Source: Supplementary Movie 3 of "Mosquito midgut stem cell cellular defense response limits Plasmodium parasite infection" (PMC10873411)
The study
The authors examine how midgut progenitor cells (stem cells and the partly differentiated enteroblasts they produce) of the mosquito Anopheles stephensi behave during infection with the rodent malaria parasite Plasmodium berghei. Oocysts are the parasite stage that grows under the basal lamina of the midgut.

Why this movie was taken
It is part of the live imaging of progenitors and oocysts in infected females, here 14 days after infection, in top view (Movie 4 is the side view). Females of the HP10 line (GAL4 driving UAS-tdTomato) had a second blood meal to distend the gut; legs and heads were removed and the midgut was imaged through the cuticle by confocal microscopy. Red: tdTomato, in midgut progenitors; the line also labels hemocytes. Green: GFP made by the parasite, marking oocysts. Single panel. Printed clock runs from 0 to about 12 h over 145 frames, so about 5 min per frame, although the methods state a z-stack (1 µm steps) every 10 min. Scale bar 20 µm.

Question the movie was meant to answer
How do the red cells and the green oocysts behave relative to each other over time, and does either change in shape, position or brightness?

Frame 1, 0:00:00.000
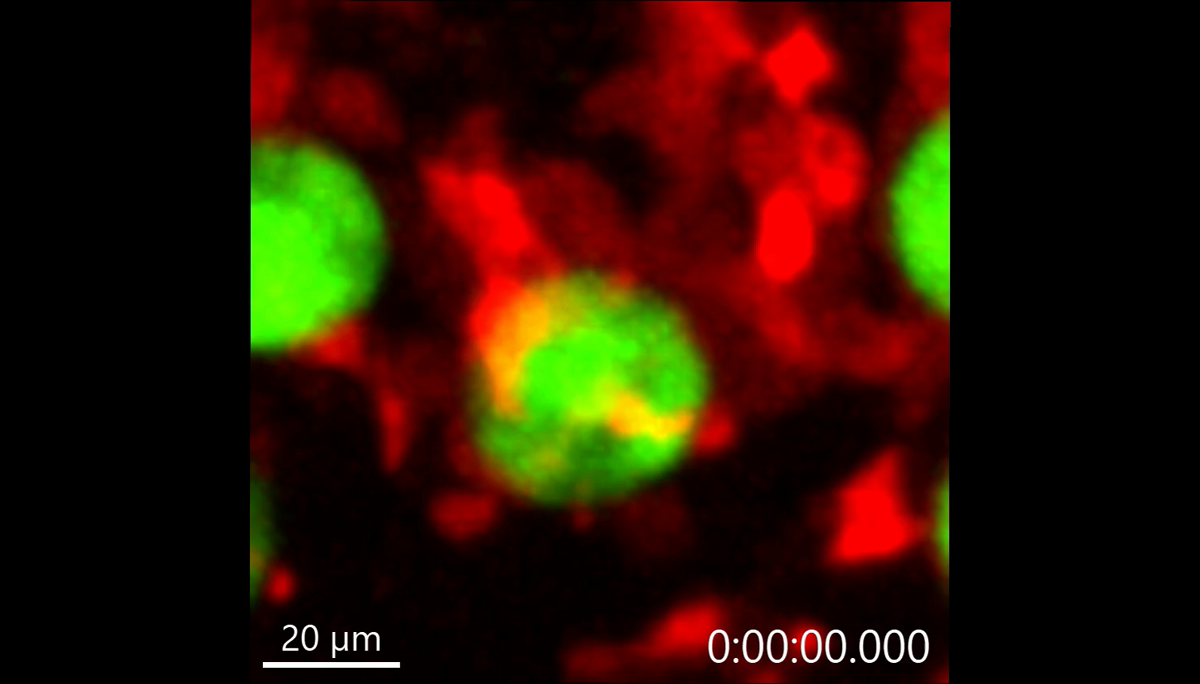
This is the infected midgut wall of a living mosquito, where parasite and host tissue share a narrow space. The gut is a single epithelium of absorptive enterocytes with small basal progenitors between them. In insect midguts, stem cells divide and their enteroblast daughters grow and integrate to replace lost enterocytes. *P. berghei* crosses this epithelium as an ookinete, then settles beneath the basal lamina as an oocyst, growing for days while its nuclei multiply, before dividing into sporozoites. Oocysts and progenitors therefore occupy the same basal layer, and the movie asks whether they contact, move or alter one another.

At day 14 the oocysts are large and crowded: the complete one is about 34 µm across, with parts of at least three others around it. Their smooth, round outlines suggest intact capsules, and their uneven GFP could reflect cytoplasm being partitioned for sporozoite formation, though this is a guess. The tdTomato cells range from compact, bright ovals to angular and elongated forms, with fainter, broader cells among them that may be differentiating or lie deeper. One elongated cell reaches the central oocyst and overlaps its edge, and a second signal crosses its far side. From above, overlap cannot separate wrapping from lying over or under, and some of these cells could be hemocytes.

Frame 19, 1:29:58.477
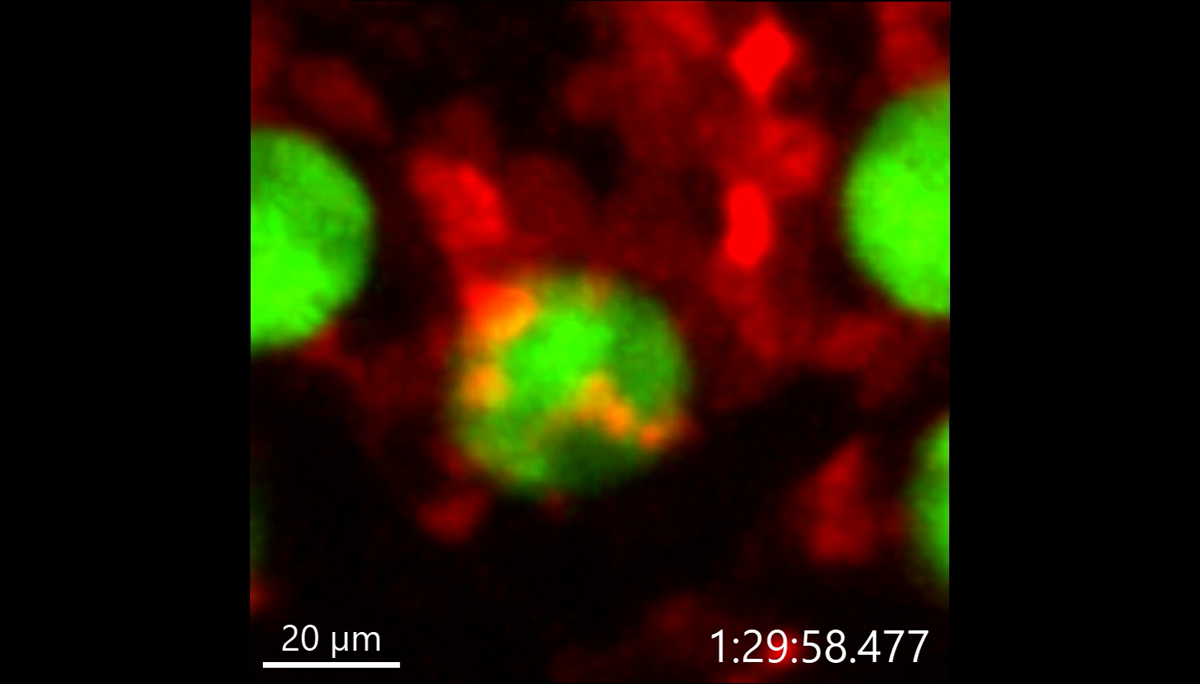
The oocysts hold their form over these 90 minutes, while the tdTomato cell on the central oocyst changes how it covers it. The band along the oocyst's edge, continuous for the first hour or more, has become two patches by the end. The signal across the far side lengthens toward the middle into a kinked, beaded strand beside a darkening part of the parasite. Progenitor processes or hemocytes could be shifting over the capsule, or thin cytoplasm between thicker parts could be fading from view. The oocyst stays about 34–35 µm wide, so there is no sign of rupture, but its total GFP falls by about a fifth, with a distinct step near 1:15. The flanking oocysts dim little or not at all, so this parasite is either sinking deeper or losing some signal.

Away from the oocyst, tdTomato cells mostly keep their neighbours, so they are not migrating. The wall itself deforms: the gap between the flanking oocysts narrows by about 5 µm, perhaps as the distended gut relaxes or tilts. tdTomato dims across the tissue, including in the angular cell, most steeply in the first 20 minutes, which settling of the gut explains better than steady bleaching. The compact oval cell stays bright but narrows slightly, without dividing.

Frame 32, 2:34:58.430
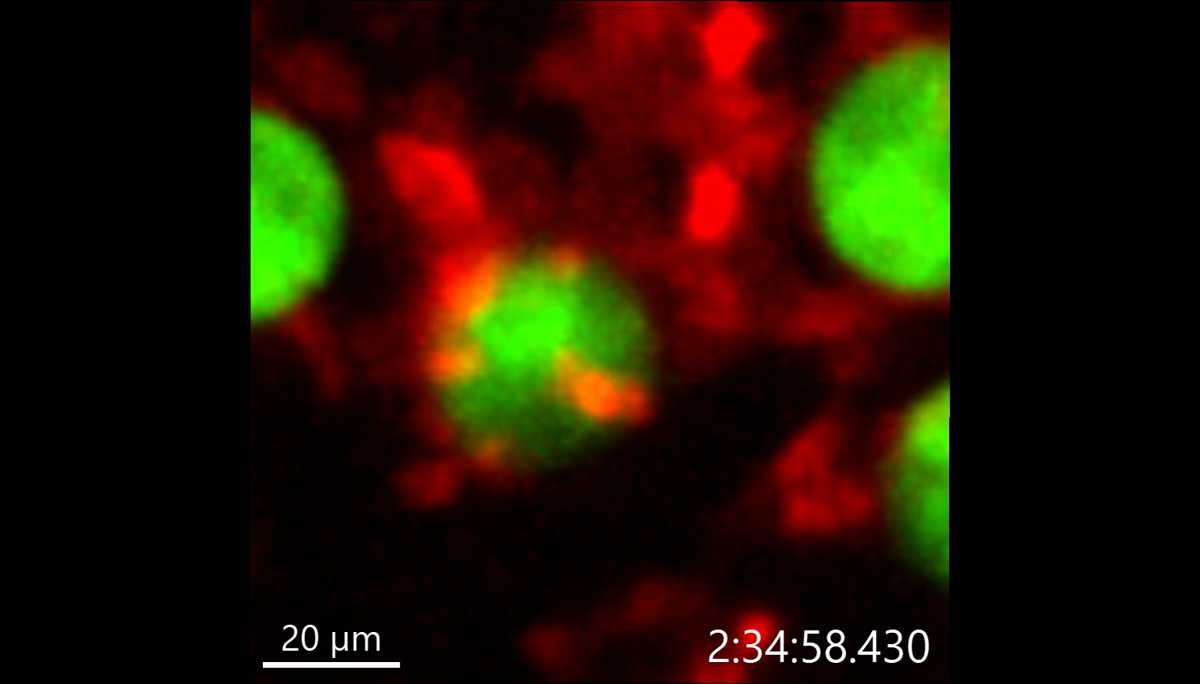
The tdTomato cell on the far side of the central oocyst appears to gather itself into a compact body. Its kinked strand first thickens and its beads merge between about 1:40 and 2:15, then the inner end fades, leaving a bright mass about 8 µm long with a short stub at the oocyst margin. Thickening argues against simple fading here and suggests cytoplasm being drawn together, by a progenitor retracting a process or a hemocyte rounding up, though a cell turning or rising into focus could look similar.

Along the opposite edge, the two patches are partly rejoined by fainter signal, so that split was not lasting, and a small tdTomato spot appears on the lower margin after about 2:15. A triangular cell beside another oocyst broadens toward it.

The central oocyst stays round, but its periphery dims and it measures about 32 µm; modest shrinkage or a depth change could explain this. Neighbouring oocysts stay bright. The gap between the flanking oocysts no longer narrows; the tissue now mostly shifts together.

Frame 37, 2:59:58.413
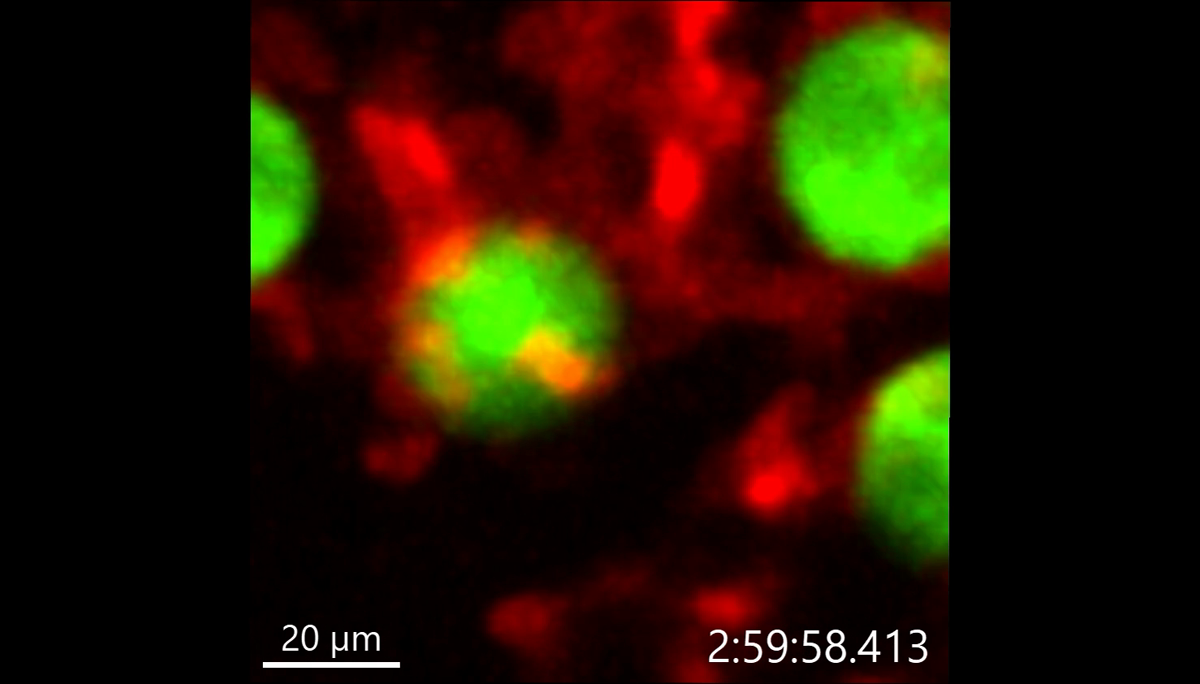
The tdTomato cells keep remodelling while the parasites stay intact, and the rounding-up noted earlier was not lasting. The compact mass on the central oocyst becomes elongated again: its inner end brightens and broadens over the parasite, mainly in the last 10 minutes, while its stub at the margin fades. A cell shifting its cytoplasm between short processes would fit, as would a cell tilting through the focal plane.

The triangular cell also reverses its earlier spread. It narrows, draws back from the neighbouring oocyst, and from about 2:50 shows a bright spot at its base, probably cytoplasm gathering or a cell body entering focus. The angular cell narrows but dims no further.

The central oocyst, still round and about 32 µm wide, shows no further shrinkage, and its GFP climbs back by about 12%. That recovery suggests that its earlier dimming came at least partly from a change in depth, not from a steady leak. Oocysts and cells move about 6 µm together, so gut movement accounts for most displacement, and these cells change shape without clearly migrating.

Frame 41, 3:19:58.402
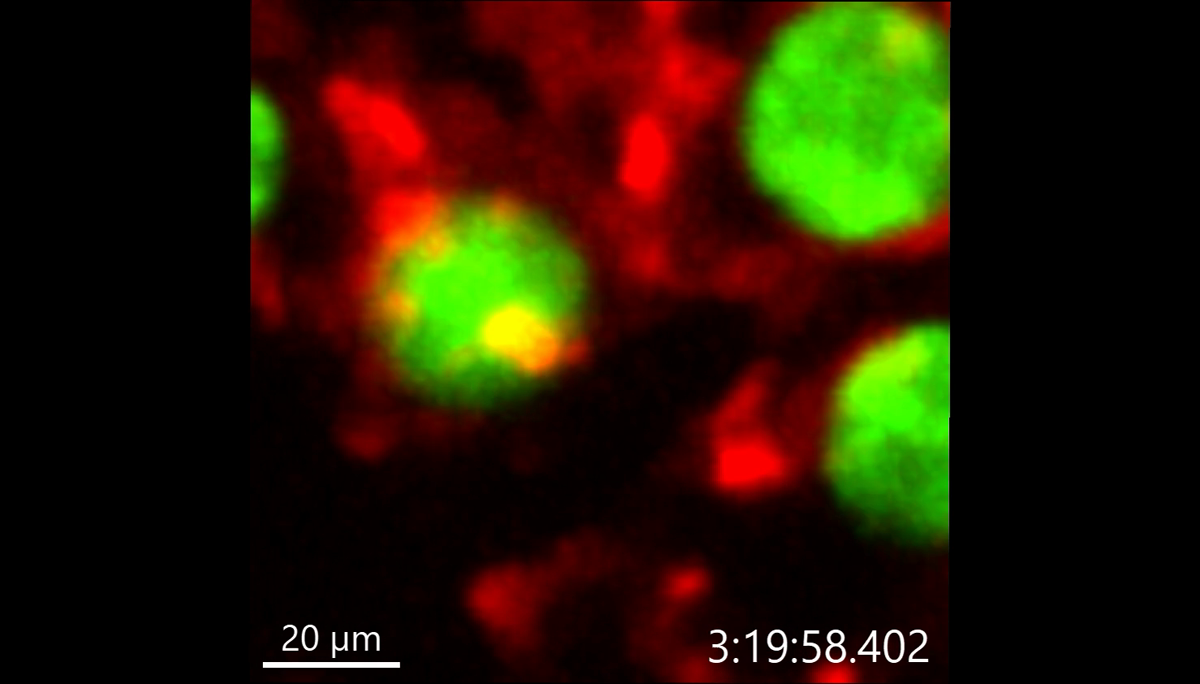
The tdTomato cells at the parasite surface continue to redistribute their cytoplasm while the oocysts stay intact. On the central oocyst, the inner end of the far-side cell becomes brighter and fuller by 3:10 and then holds, and its marginal stub returns. This supports a cell shifting cytoplasm between short extensions, although tilting still fits. Strong tdTomato and GFP now coincide there; from above this cannot separate a cell stacked on the parasite from one that has taken parasite material up, but the oocyst as a whole is brightening, by about 14% over these 20 minutes, so there is no sign of net loss.

On the opposite side, tdTomato strengthens where the elongated cell meets the oocyst, while the patches further along the margin fade, so coverage is becoming less even. Thin tdTomato crescents also become clearer along two neighbouring oocysts, perhaps flattened cells on their surfaces or tissue pressed aside.

The triangular cell's bright base spreads from about 6 to 11 µm across, and its process remains, with no division. The central oocyst is still about 31–32 µm wide, and another shared 6 µm shift preserves the oocysts' spacing, so the gut is moving as a sheet.

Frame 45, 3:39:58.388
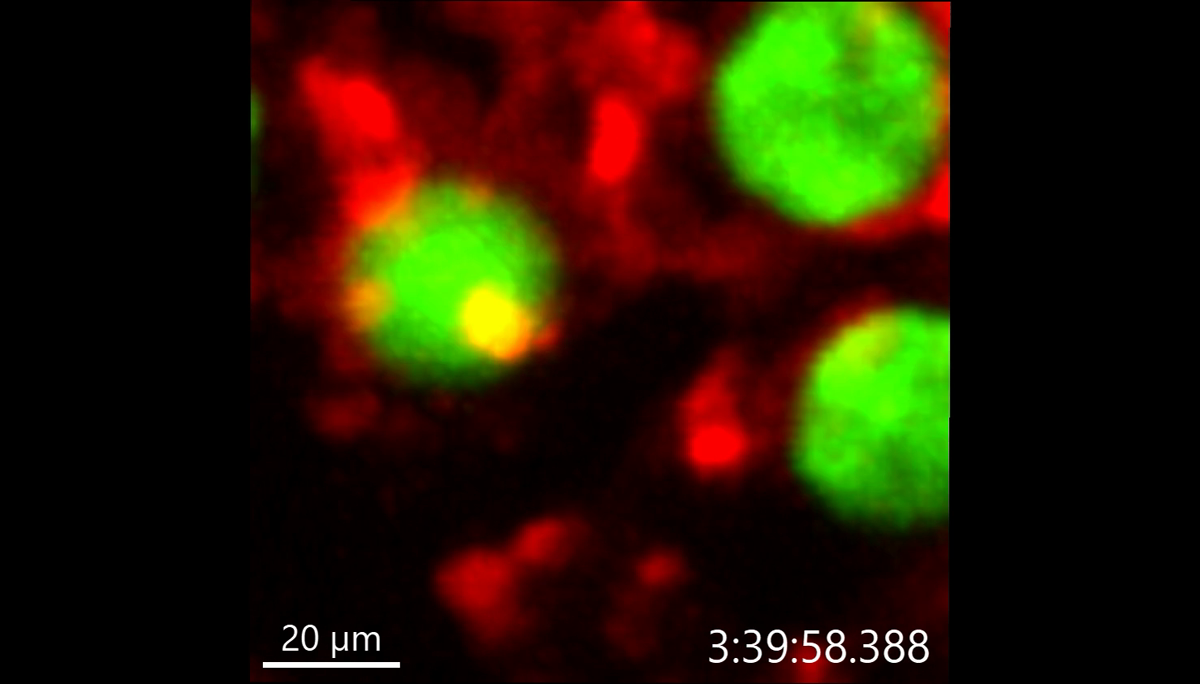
The tdTomato cells keep cycling between spread and compact shapes while the oocysts they touch stay intact. The triangular cell's base, which had spread toward the neighbouring oocyst, draws back into a rounder mass about 8–9 µm across as its upper process broadens and brightens. This probably reflects cytoplasm moving within one cell rather than division, since no second body separates. The far-side cell on the central oocyst also becomes more compact, keeping a short stub at the margin.

Across from it, one marginal patch brightens again by 3:35, so the fading noted earlier did not last. The angular cell and the tdTomato signal at the oocyst edge look more continuous, through a broadening process or better overlap in depth. Below, a cell gains a distinct lobe after 3:30, perhaps an extension or a neighbour entering focus.

The central oocyst remains about 31 µm wide. GFP evens out in its neighbours, but a focal shift could explain that, and the whole wall moves another 5 µm with its oocyst spacing preserved.

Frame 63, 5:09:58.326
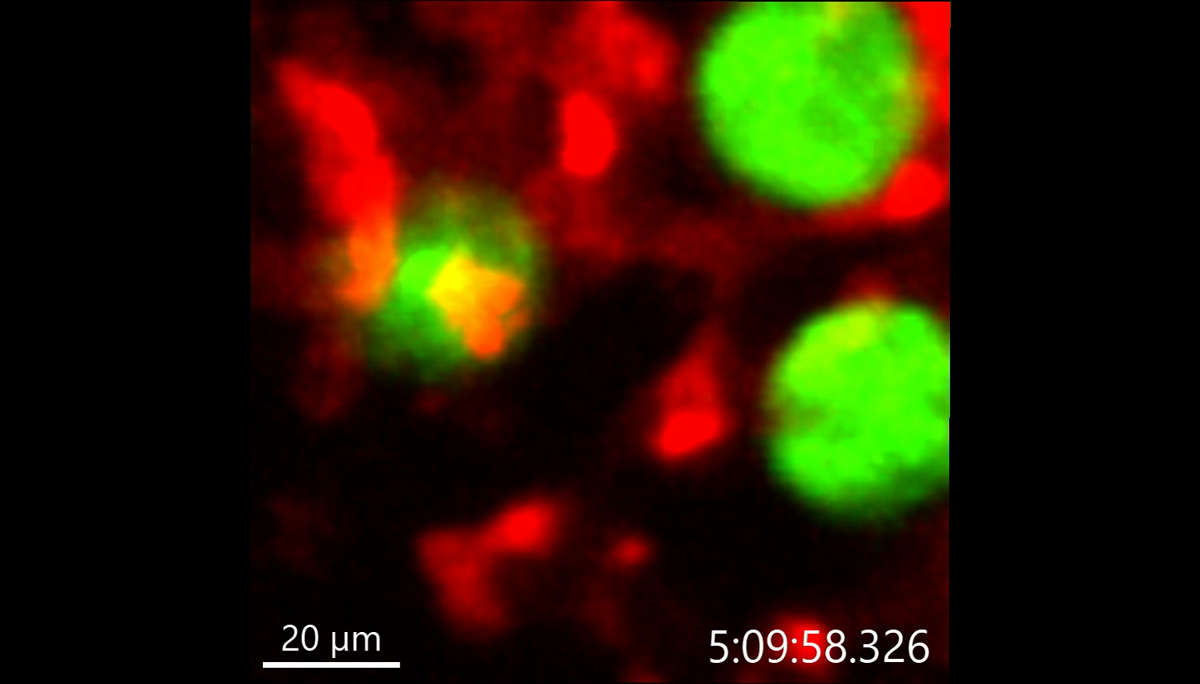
The central oocyst gives way where the tdTomato cells touch it, the first clear break from earlier reversible shape changes. Until about 4:40, the far-side cell slowly lengthens inward and the marginal patches rejoin into a band. Between 4:40 and 5:00, tdTomato coverage of the parasite grows by about a third, and GFP falls by about 40% around its periphery but only about 30% in total. The middle stays bright between two tdTomato masses: a lobed body about 13 µm across and a solid process from the angular cell, now inside the oocyst's margin, with a faint bulge of GFP lying beyond it.

Neighbouring oocysts stay bright, which argues against general bleaching. The companion side view at the same times shows the half of the parasite between these cells pinched into a wedge while the opposite end keeps its width, so local squeezing or collapse probably explains much of the dimming. The capsule may have been breached, although no GFP is seen escaping; *P. berghei* capsules become mechanically weaker as sporozoites form (PMC10721906), so spontaneous failure is also possible. Whether the cells caused the change or responded to it is unresolved, as is engulfment, since overlap alone cannot show uptake. The new state persists through 5:10.

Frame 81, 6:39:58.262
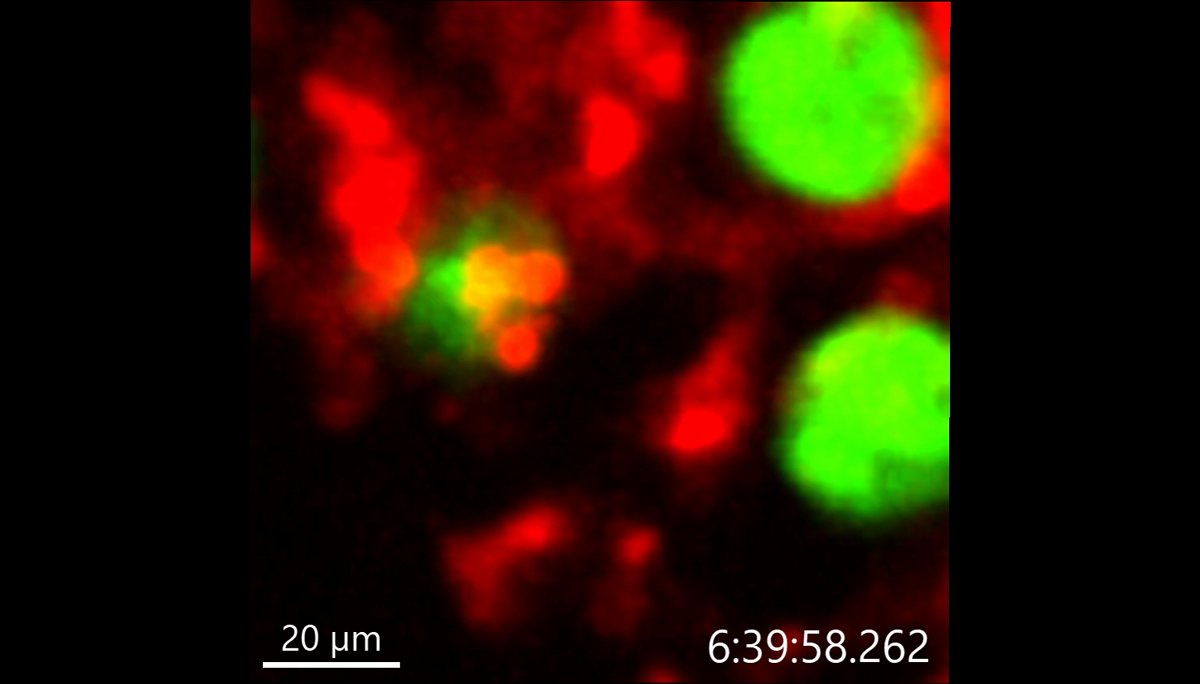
The damaged central oocyst keeps losing parasite material, now slowly, while the tdTomato cells on it round up into separate lobes. Its bright GFP remnant shrinks steadily from a block to a small wedge, and the faint outline contracts from about 30 to 25 µm. This lack of recovery over 90 minutes makes a passing tilt less likely and fits a breached capsule that is deflating. Leakage, degradation and sporozoite release are all possible, though no parasites are seen leaving.

The lobed body resolves into three rounded masses, each about 6–8 µm, with the lowest nearly detached. These could be several hemocytes or progenitors packed together, or one cell blebbing or fragmenting. GFP weakens where they overlap the parasite, which clearance could explain, but uptake remains unproven. The angular cell swells in its middle and becomes knobbly, its tip still at the oocyst's margin.

Neighbouring oocysts stay round and bright, so the loss is confined to this parasite.

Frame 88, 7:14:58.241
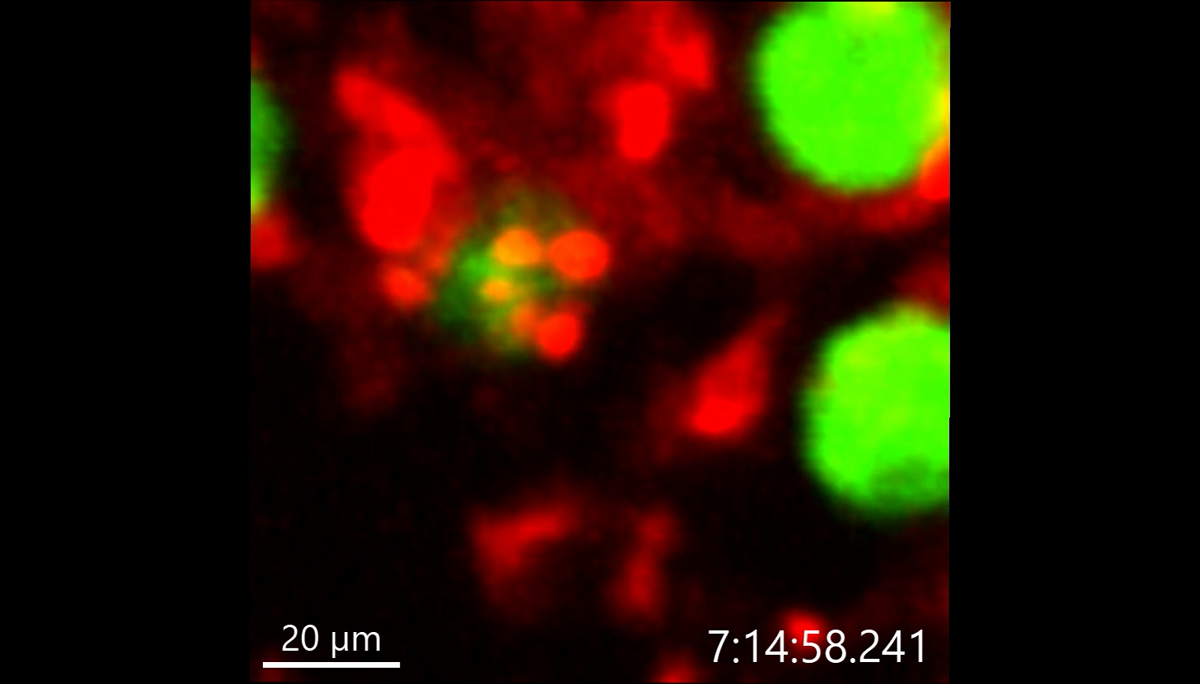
The tdTomato cells touching the damaged oocyst now break up into separate rounded bodies, which favours blebbing or fragmentation over simple repacking of whole cells. The angular cell parts first: between 6:50 and 7:00 its tip becomes a ball about 6 µm across at the oocyst's margin, while the rest rounds into a smooth mass that keeps its long upper process. On the parasite, a piece only 4–5 µm wide pinches from the lobed body by about 7:05, and the bridge between the two upper lobes is lost by 7:15. Thin links below detection could persist, and tightly packed hemocytes remain possible. tdTomato cells away from this oocyst do not fragment, so the cause is probably local, perhaps cell death or injury beside the broken parasite.

The GFP remnant fades into a diffuse patch, with weaker overlap in the lobes, as leakage or degradation would produce. The faint outline contracts only a little, to about 24 µm, yet total GFP drops by more than a quarter in these 35 minutes, so the loss of parasite material has not slowed even though the shell changes less. Neighbouring oocysts remain intact and bright.

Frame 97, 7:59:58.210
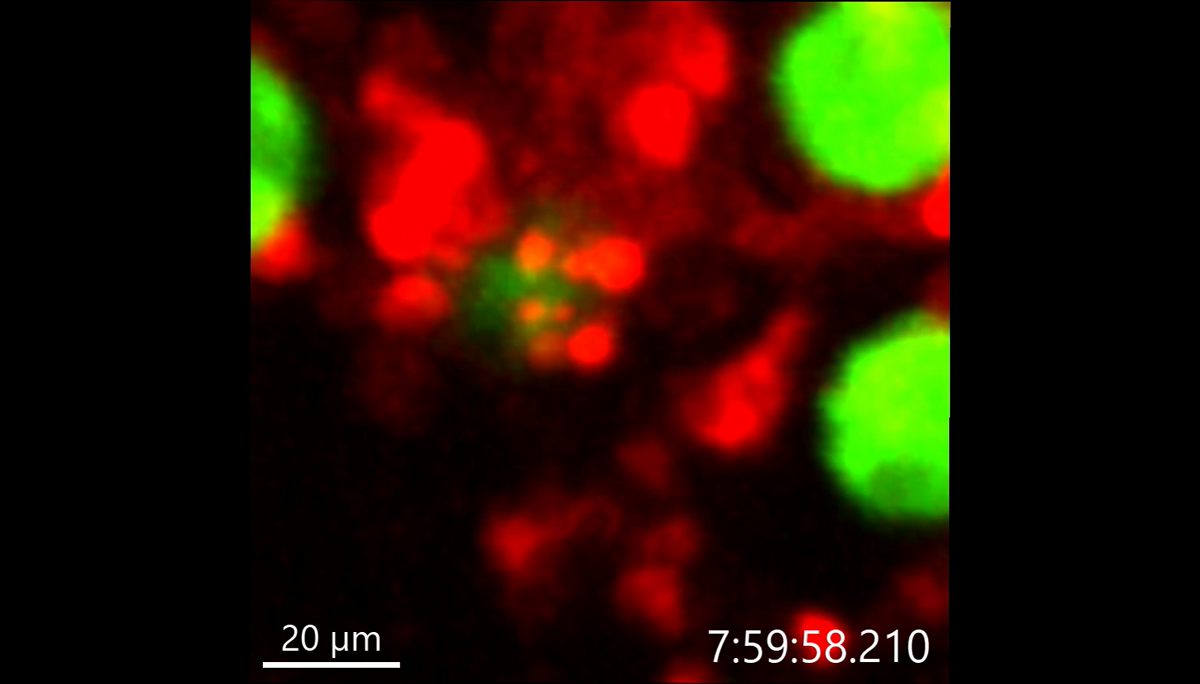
The tdTomato bodies on the damaged oocyst exchange or rearrange material as the parasite's GFP keeps draining away. A bridge rejoins the two upper lobes by 7:30, so their split at 7:15 was not clean. By 7:40 it has parted nearer the left lobe, leaving a knob on the right one while the left shrinks from about 7 to 5 µm. A second small spot emerges beside the central fragment by about 7:50. Continued blebbing or fragmentation fits, but the rejoining also allows linked parts of a living cell.

The lobes lose overlapping GFP along with the surrounding parasite. This fits simple stacking, yet engulfed GFP can also dim in acidic compartments, so uptake stays open.

The angular cell gathers into a broader mass with a shorter-looking upper process, and its detached tip becomes less sharply rounded. The compact oval cell widens from about 8 to 10 µm without dividing, by spreading or a depth change. Neighbouring oocysts remain bright and round.

